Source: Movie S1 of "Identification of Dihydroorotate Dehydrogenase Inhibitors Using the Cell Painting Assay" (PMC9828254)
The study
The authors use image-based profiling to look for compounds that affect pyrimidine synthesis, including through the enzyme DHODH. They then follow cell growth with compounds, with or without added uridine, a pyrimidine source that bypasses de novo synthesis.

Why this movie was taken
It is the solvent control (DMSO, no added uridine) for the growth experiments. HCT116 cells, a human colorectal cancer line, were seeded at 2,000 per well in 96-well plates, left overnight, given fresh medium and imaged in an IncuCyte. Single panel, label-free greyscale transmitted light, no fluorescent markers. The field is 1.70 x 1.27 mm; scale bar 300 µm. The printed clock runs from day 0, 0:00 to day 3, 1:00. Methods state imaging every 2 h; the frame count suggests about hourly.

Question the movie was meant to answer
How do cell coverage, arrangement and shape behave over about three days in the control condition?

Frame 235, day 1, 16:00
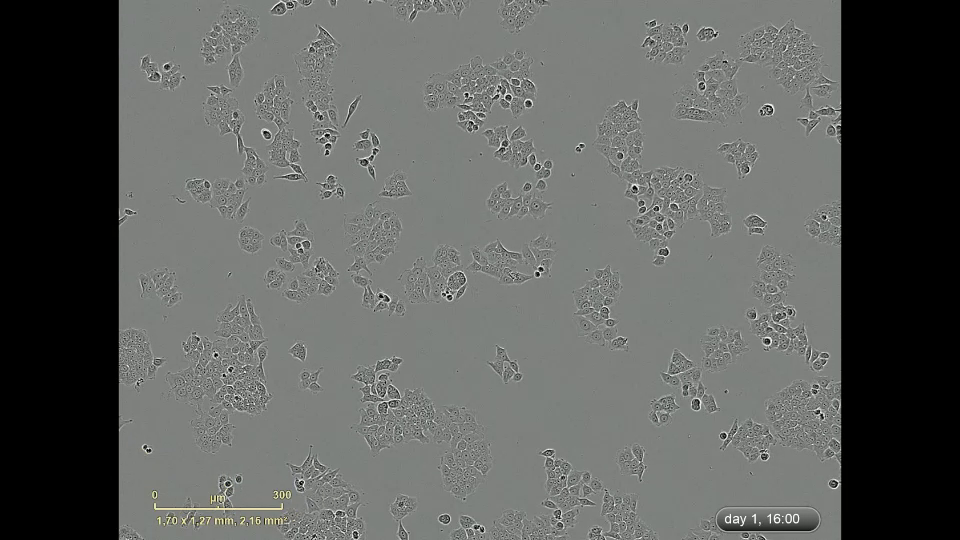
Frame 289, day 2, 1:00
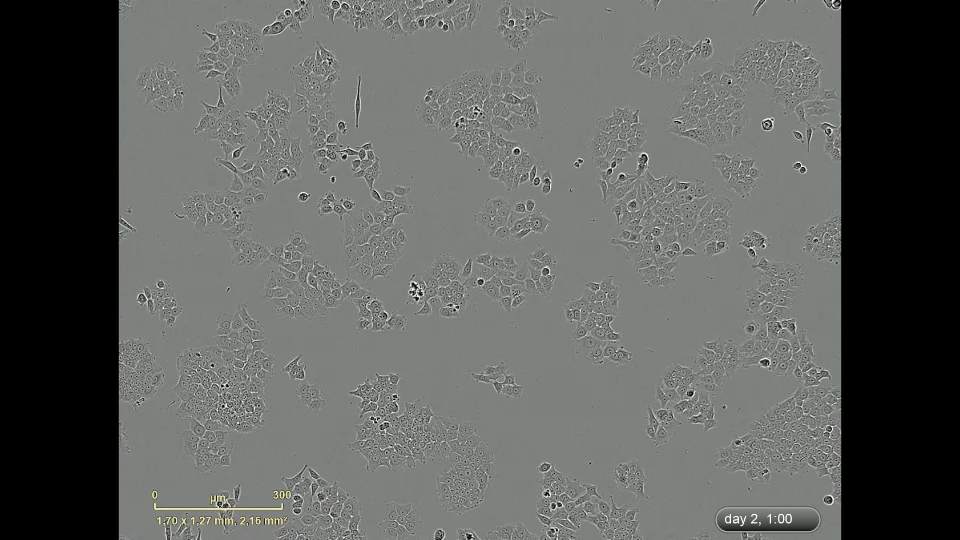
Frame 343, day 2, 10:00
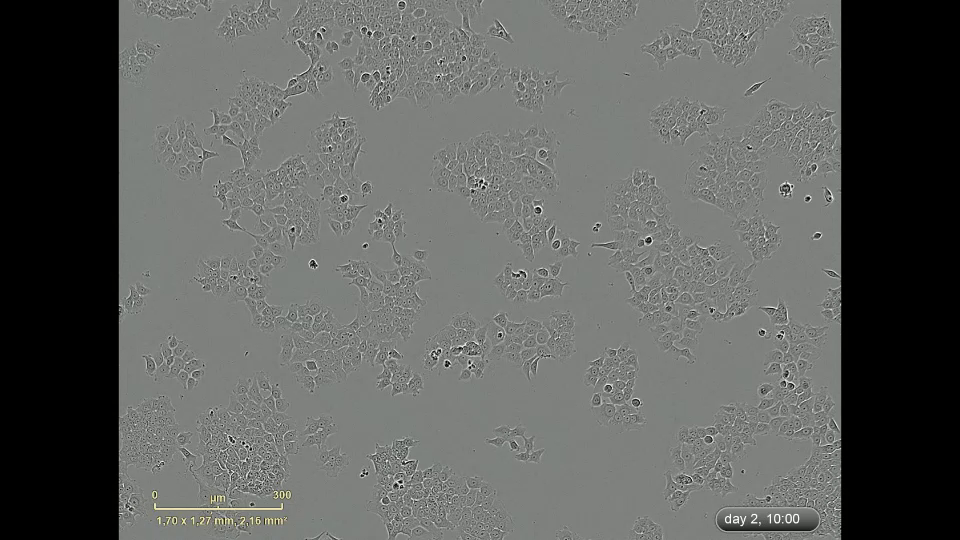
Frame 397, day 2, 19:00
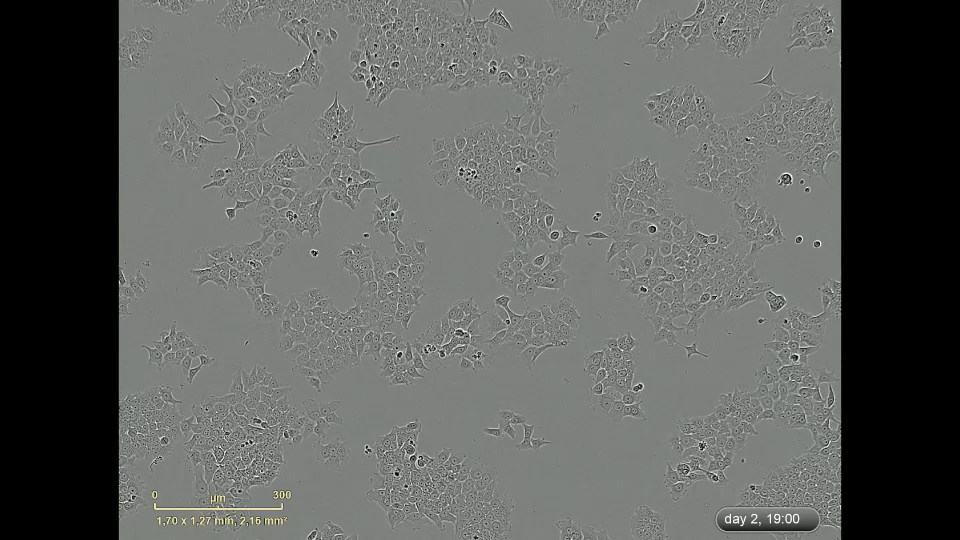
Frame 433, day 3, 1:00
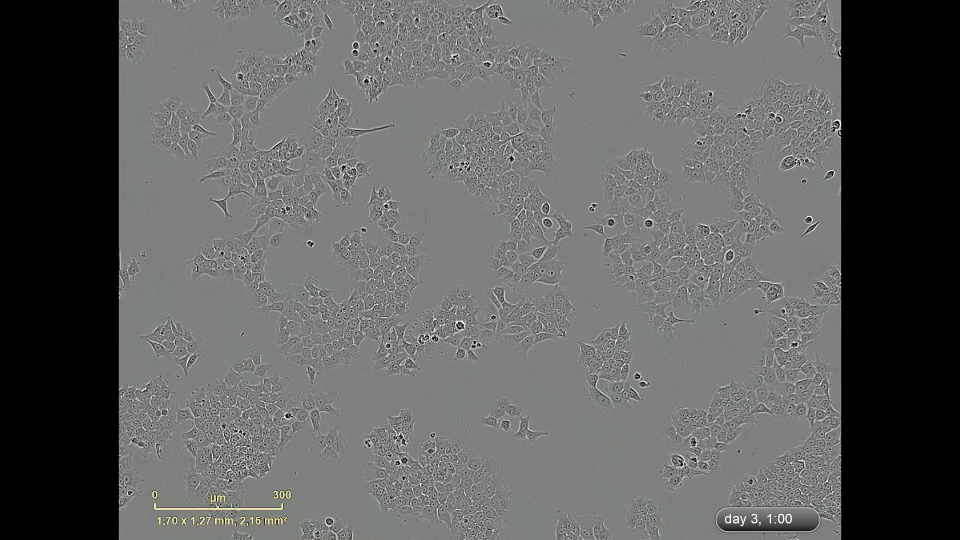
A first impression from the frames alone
The supposed solvent control stops expanding with about half the substrate free. Seen: coverage rises steadily to about day 1, 16:00, then slows and reaches only about half the field, with wide gaps still open. Companion films noted earlier split into ones that close and ones that stall, and this one stalls. Known: HCT116 normally grows to a closed sheet. Inference: the file is probably a DHODH-inhibited or active-compound condition without uridine, or the well is abnormal. The delay argues against immediate toxicity and fits gradual exhaustion of a resource.

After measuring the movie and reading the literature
"Control" film that stalls is the drug film
The film thought to show untreated colon cancer cells stopping half-way across the dish is very probably the paper's film of cells given test compound 2 without uridine, so the stall is the growth block the authors already report.

Two limits first. The film itself carries no drug label, so its identity rests on the authors' figure labels. The cause of the stall cannot be tested here, because no film adds uridine at the slowdown.

The first reader saw cells that spread and then stopped with about half the dish bare, and suspected that this was not an untreated control. Both points hold. Coverage rises from 11.5% to 35.2% at 40 h and ends at 52.3% at 73 h. Spread continues at 0.8-0.9% of the field per hour until about 54 h, then drops to 0.2-0.3. This is later than the reader's day 1, 16:00, and later than the published curve levels. Of five other films, two also stall (46% and 62%) and three close (92-97%), so the open gaps are not a fault of the method. Every hour up to frame 433 is a new image.

The identity was only assumed from the file number. Figure S7 prints stills of the wells, and its 'cpd 2' row shows this field: 57 of 58 cell-group positions read from the 0 h still land on cells in the movie without any shift, against 17-38% in the five other films and at most 45% for random points after shifting. Positions were read by eye, not blind. The 72 h still agrees by eye, down to a single long thin cell. By the same test s006 is the brequinar film (32 of 32), s003 the compound 7 film (31 of 32) and s005 the field labelled DMSO (37 of 37), which closes. s002 and s008 were not matched to a panel.

The stall is then the result the authors report: compounds 2-7 slow HCT116 growth from about 36 h, and uridine restores it; Figure 3C plots compound 2 levelling at about 40-50%. Pyrimidine shortage as the cause rests on their rescue experiments and on older brequinar work. Gradual exhaustion of a nucleotide pool fits the delay but was not measured. Texture falls in all three stalled films, consistent with flattening, so area may overstate cell number late on.

One archival point deserves a note to the authors: in Figure S6 the 'DMSO' and 'DMSO + uridine' rows appear to show the same field, and both match s005 (37 of 37 and 31 of 31). This looks like a panel placed twice, and leaves open which condition s005 shows.

s001 should not be used as a solvent control: it is very probably compound 2 at 10 µM without uridine.

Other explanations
1. A DMSO well that is abnormal. Against: same field as 'cpd 2' (57 of 58), not 'DMSO' (16% in main); starting coverage 11.5% lies within the other films' 10.8-14.2%. About 1%.
2. Figure S7 mislabelled, so the well had another inhibitor. For: Figure S6 'DMSO' and 'DMSO + uridine' rows show the same field at 0 and 24 h, both matching s005 (37 of 37, 31 of 31). Against: brequinar and compound 7 panels match other movies. The growth curve cannot separate compounds 2, 5, 6 and 7, whose published plateaus overlap. About 3%.
3. Normal plateau of HCT116. Against: published DMSO curves close, and so does s005. Under 1%.
4. Focus, contrast or repeated frames. Against: gaps are plain by eye, every hour is a new image until frame 433, the same mask reports 92-97% in three films. Under 1%.
5. Immediate toxicity. Against: coverage doubles in 21 h over 3-24 h, against 21-28 h in the others. The three stalled films in fact double slightly faster (21-23 h) than the three closing ones (25-28 h), in area only; flattening could explain this and it was not tested.

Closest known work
PMC9828254 (source, opened): the same field and the same effect; only the file's assumed label differs.
PMC1977736 (passages opened): brequinar depletes pyrimidine nucleotides, cells accumulate in S phase, uridine prevents or reverses the growth block at brequinar below 30 µM; same principle, but drug-response assays and mouse colon tumours, with no hourly films of compound 2.
PMC8405683 (not opened; abstract opening seen): DHODH inhibition in neuroblastoma, a lead only.
Nothing biological is left as new.

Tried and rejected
First coverage mask was too generous; replaced. The overlay clock differs slightly in size between main and the rest: an export detail, not used. A guess that files are stored alphabetically by treatment was dropped: it predicts brequinar for s001, contrary to the panel match. s002 and s008 did not match a uridine panel on inspection by eye and were not scored, so not every movie need show a figure's well. Supplement panels could not be loaded as pixels, so matching used eye-read coordinates, checked with flips, random points and non-matching movies. Uridine added at the slowdown cannot be tested with these data.

